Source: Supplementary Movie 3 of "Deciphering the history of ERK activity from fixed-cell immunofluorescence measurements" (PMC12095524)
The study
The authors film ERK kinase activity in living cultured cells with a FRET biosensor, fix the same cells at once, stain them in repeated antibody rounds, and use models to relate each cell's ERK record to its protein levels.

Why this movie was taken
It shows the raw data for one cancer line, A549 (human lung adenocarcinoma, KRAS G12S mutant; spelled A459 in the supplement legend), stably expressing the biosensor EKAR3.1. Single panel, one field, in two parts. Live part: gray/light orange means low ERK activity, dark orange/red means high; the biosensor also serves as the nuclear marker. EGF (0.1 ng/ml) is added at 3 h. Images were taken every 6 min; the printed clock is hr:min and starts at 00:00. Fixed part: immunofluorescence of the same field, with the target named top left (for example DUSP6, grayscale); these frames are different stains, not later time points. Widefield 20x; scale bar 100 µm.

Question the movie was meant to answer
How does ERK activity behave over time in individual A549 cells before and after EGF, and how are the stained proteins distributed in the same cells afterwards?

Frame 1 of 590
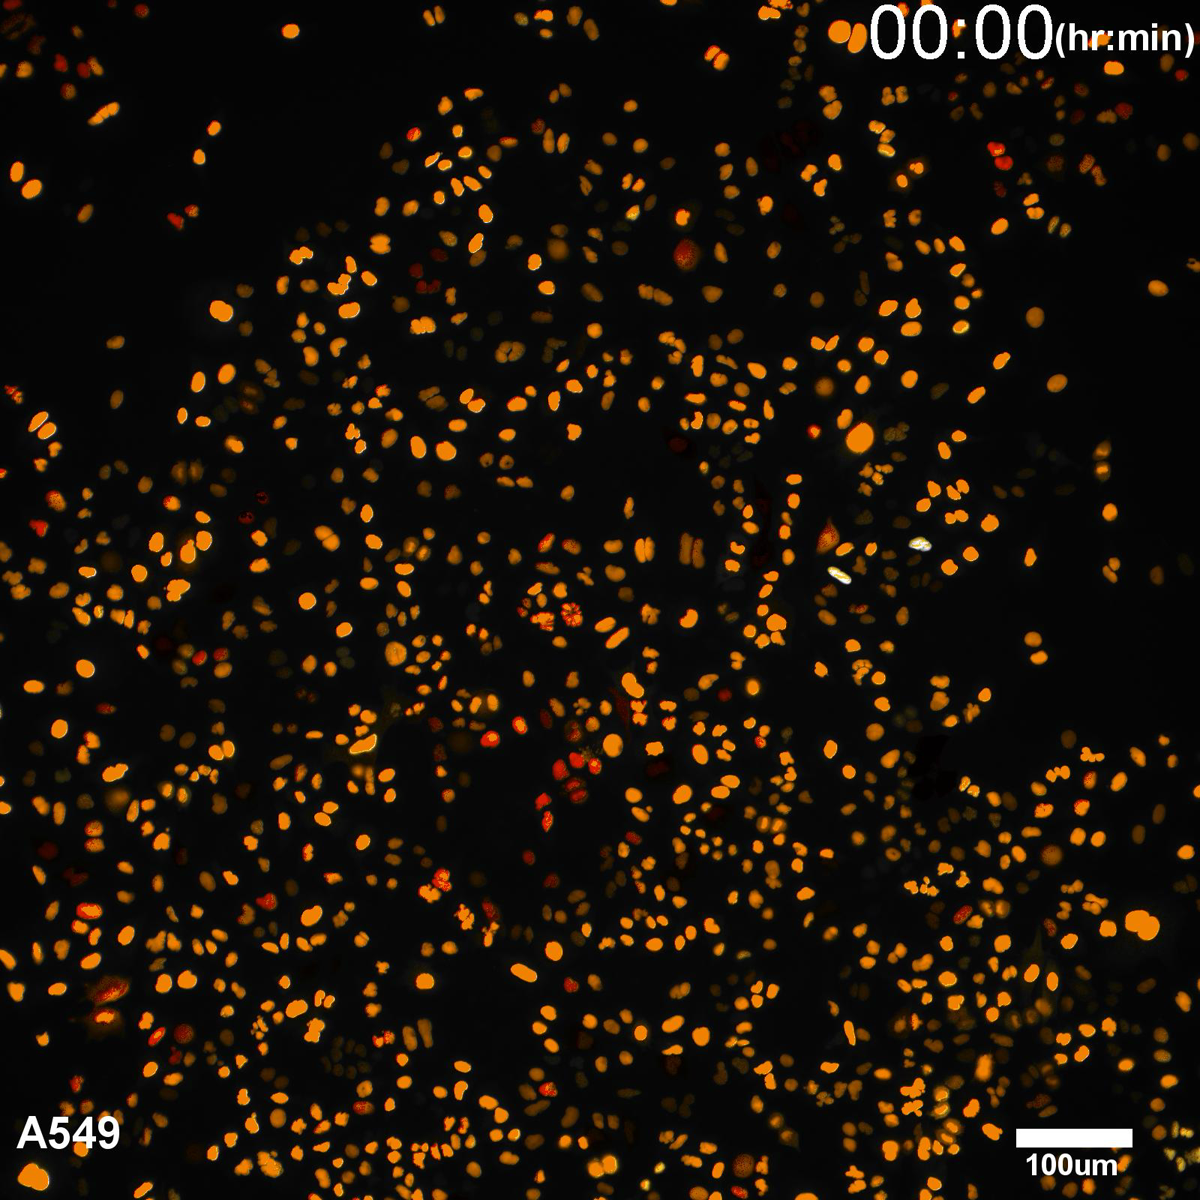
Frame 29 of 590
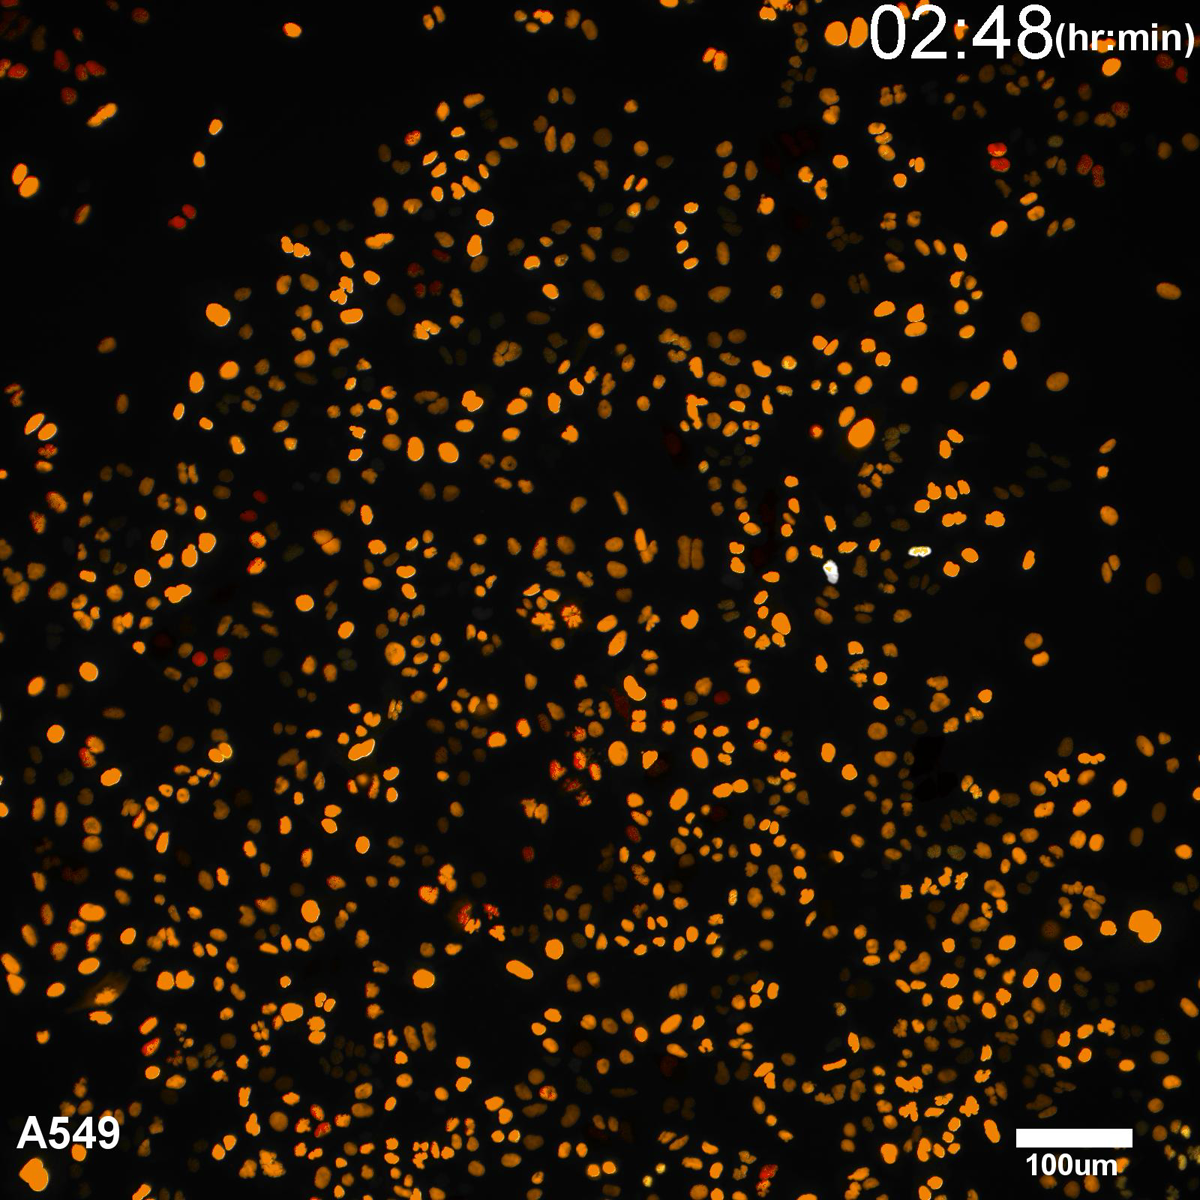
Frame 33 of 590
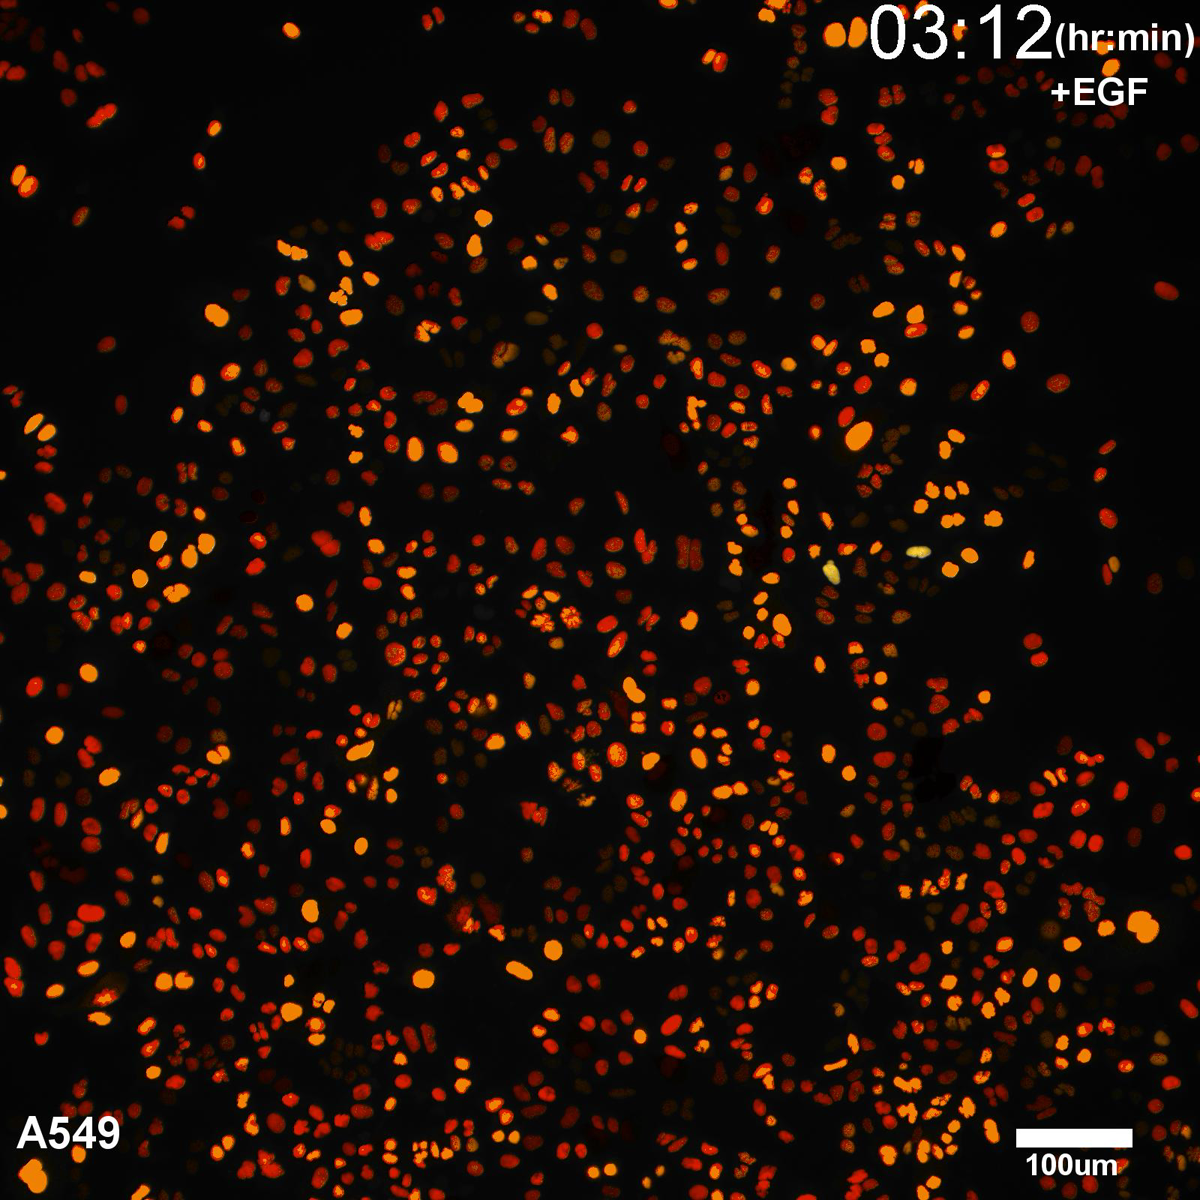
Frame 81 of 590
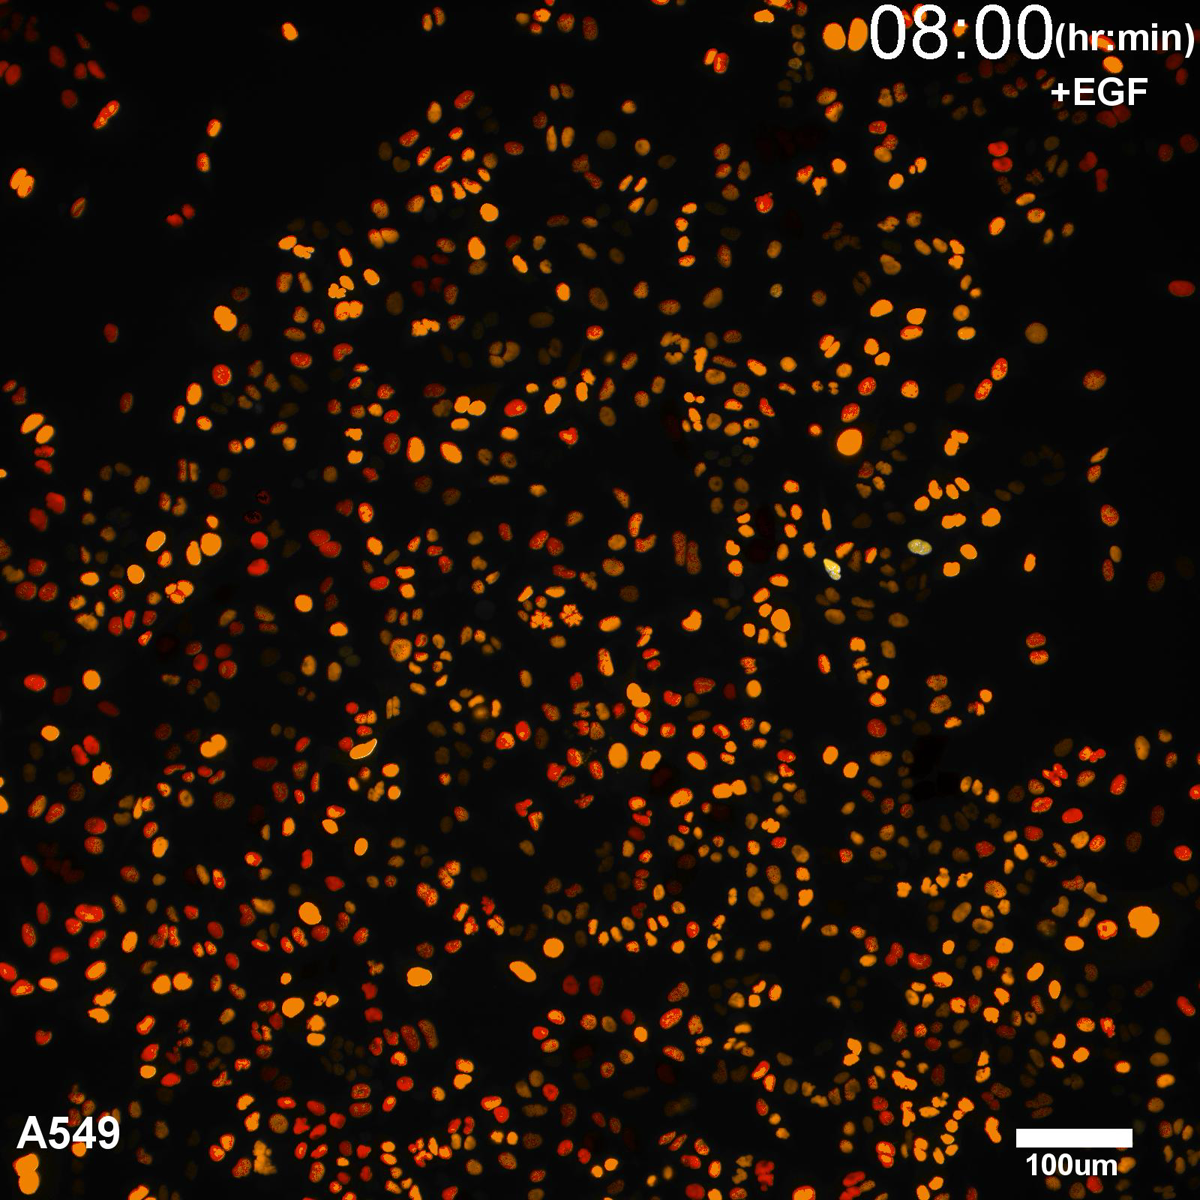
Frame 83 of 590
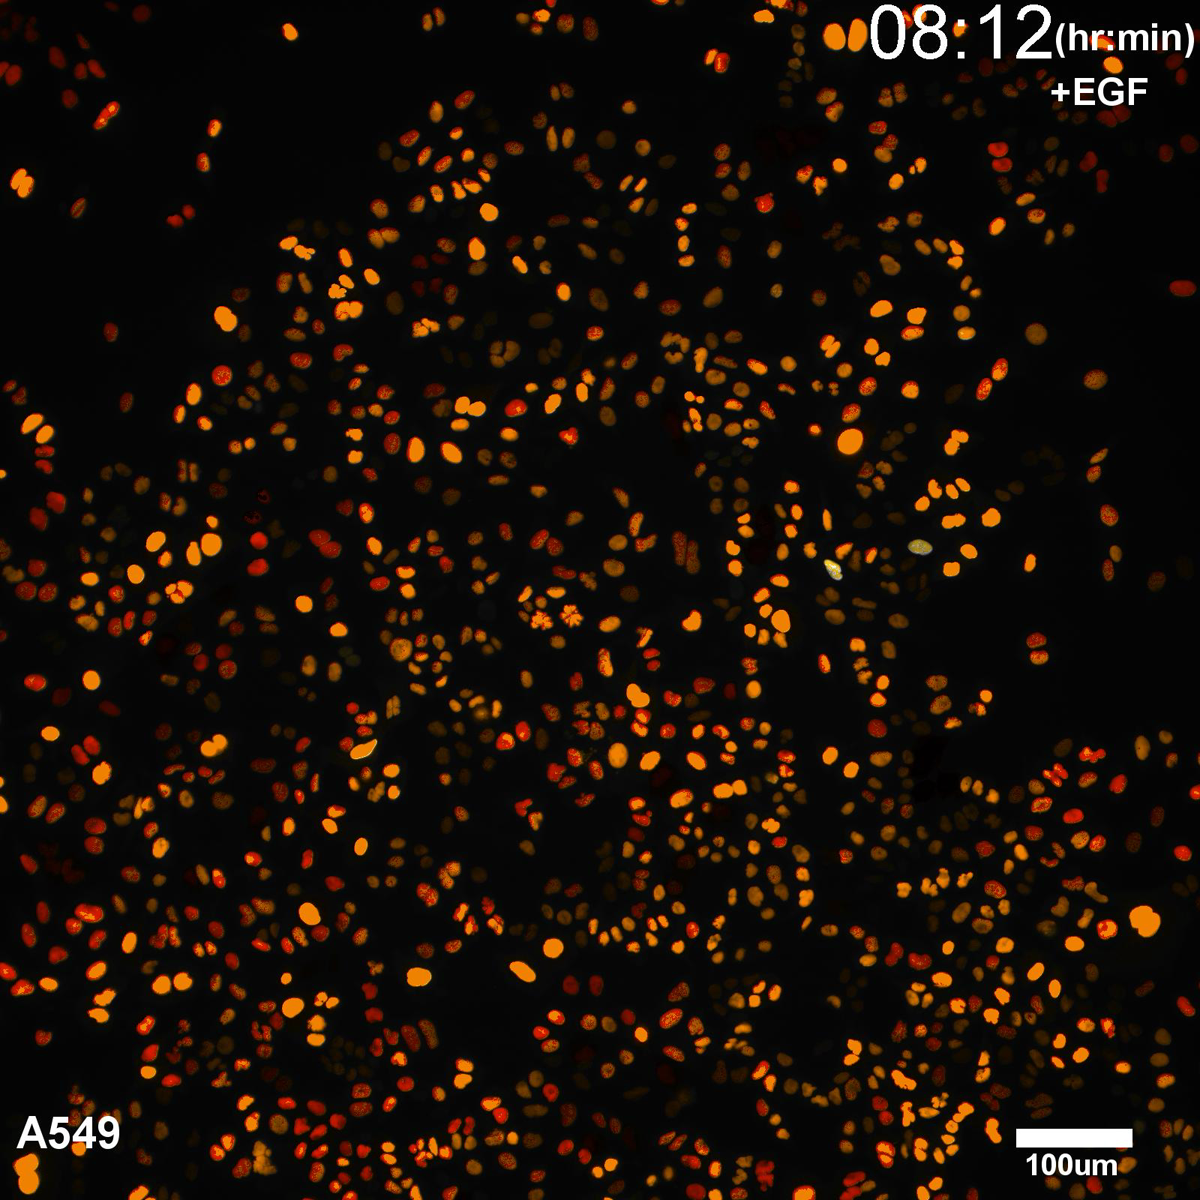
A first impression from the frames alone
Two neighbours with multilobed nuclei start ERK-high, survive filming, and are rich in phospho-c-Fos and c-Myc but poor in Fra-1 and c-Jun. Both nuclei keep the same petal-like form from 00:00 to fixation and Hoechst shows matching lobes, so neither mitosis nor terminal apoptosis fits. They read ERK-high before EGF, unlike most cells. The notes place them among the dimmest for Fra-1 and c-Jun yet bright for c-Myc, phospho-c-Fos and EZH2, with one or both pRb-positive. ERK normally supports Fra-1, so ERK-high cells without AP-1 protein are unexpected. Inference: sisters from a faulty mitosis, with an altered lamina or cytoskeleton, inherited an unusual signalling state. Other lobed nuclei do not share the low AP-1 state, so shape alone does not explain it.

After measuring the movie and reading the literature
Two neighbouring cells' lobed nuclei leak minutes apart
In one movie, two neighbouring lung cancer cells with flower-shaped nuclei each briefly leaked their nuclear sensor into the cell body, six minutes apart, and recovered; both later showed an unusual protein mix, but what links shape, leak and protein mix is untested.

What could not be tested comes first: no lamin stain exists, the parent division was not filmed, lobed nuclei were not scored blind, and the other movies gave no usable leak test. Cause and kinship are therefore open.

Two neighbouring A549 cells have deeply petalled nuclei from the first live frame to fixation, confirmed by Hoechst and EZH2. This is neither mitosis nor a dying cell. DNA stain is 1.14 and 1.35 times the median.

The protein claim holds, more strongly for the left cell. Fra-1 is at the 3rd and 18th percentiles and c-Jun at the 1st and 13th, while c-Myc, phospho-c-Fos and EZH2 lie between the 86th and 99th. pRb is ordinary on the left and near the top on the right. Sharp bright stains in the same nuclei argue against bad focus. But Fra-1 and c-Jun vary together (rho 0.78), and 12 of 978 nuclei show a looser version of the same mix.

The ERK claim needs narrowing. The nuclei start at the 93rd and 96th percentiles for red, fall to about the 80th by frame 10, sit at the 25th to 40th just after EGF, and then lie at or above the median. Part of the early red may be an edge effect, since lobed nuclei as a class were redder at frame 1. The source links Fra-1 and c-Jun to ERK only weakly in A549. The supposed paradox is softer than stated, but ERK does not explain the low Fra-1.

The first reader missed a clearer event. At 02:24 the left nucleus lost biosensor into its cytoplasm; at 02:30 the right one did. In both, nuclear signal fell as the ring nearly doubled, then recovered within about half an hour. Transient envelope rupture is the likely cause, a known behaviour in lamin-deficient cells. The right ring stayed flat when the left first leaked, which favours two separate cells. The timing is one pair.

Whether rupture or shape lowers AP-1 proteins is unresolved but doubtful. Among three other leaking cells measured singly, two are not low in both and one is, without the c-Myc or phospho-c-Fos rise. Of twenty irregular nuclei chosen by eye, one is low in both. Neighbours resemble each other across the field, so kinship or locale could account for the shared state.

The source text searched, Fig. 5, review file and legends do not report it; Fig. 6 and Supplementary Figs S5-S7 were not seen. I judge it a real event of an ordinary kind in an odd pair.

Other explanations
1. One binucleate cell, about 10%. For: adjacent, near-synchronous leaks. Against: R ring flat when L leaks; pRb 49 v 99. No membrane stain settles it. 
2. Focus or antibody access, about 10% for low AP-1. Against: sharp, bright c-Myc, pc-Fos, EZH2 in the same nuclei. Epitope-specific access is untested. 
3. Chance choice of an odd pair from about 1,000 nuclei and 20 stains, about 60% for the shape/AP-1 link. For: chosen after looking, correlated markers and neighbours, 19 of 20 hand-picked irregular nuclei lack it. Against: none of the relevant scores was blinded or automatic. 
4. Late mitosis or apoptosis, under 3%. Against: same form for 19 h with DNA, EZH2 and, in R, bright pRb retained. 
5. Focus or handling causes the halo, under 5%. Against: staggered by one frame, nuclear fall mirrors ring rise; handling jumps fall at frames 31, 131, 171. 
6. Red petals are a ratio-edge artefact; partial contribution likely. For: red lies at edges and clefts, and lobed nuclei as a class are redder at frame 1. Against as a full account: the same nuclei lose most red by frames 10-20.

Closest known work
OPENED: PMC4962089 (Robijns 2016, passages): spontaneous repeated interphase ruptures seen as loss and recovery of an NLS reporter in lamin A/C-deficient cells; fast-recovery half-time 13 +/- 6 min; its introduction says ruptures shift transcription factors and cites similar defects in cancer cells. Same: abrupt leak and recovery. Differs: engineered lamin loss, no ERK-target panel, no neighbour pair. Left as new: only that two adjacent flower-nucleus A549 cells leaked one frame apart and ended with low Fra-1/c-Jun and high c-Myc/pc-Fos. 
NOT OPENED: Vargas 2012 (PMC3342953, title via), rupture in interphase human cancer cells; this may be closer. Abstracts only: PMC12669966 and PMC8928808, PMC12611788. None of the search results described this stain pattern.

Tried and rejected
Three automatic lobing scores missed the flowers: contour solidity 0.92-0.94, convexity-defect count 1 and 2, Laplacian texture 16th percentile. Their nulls are not used; the comparison rests on 20 hand-picked, unblinded nuclei, some overlapping. First leak detector missed the pair and was swamped by handling jumps; the second recovered them but also picks up mitoses and deaths and excludes handling frames, so no rupture rate is given. Other leaking cells were matched from live to fixed by eye, not tracked. Nuclear pp70S6K in L is contaminated by a bright neighbour, and DUSP6 and pEGFR frames are shifted by up to 7 px; none is used. The candidate at (1188,784) has no matching fixed nucleus.

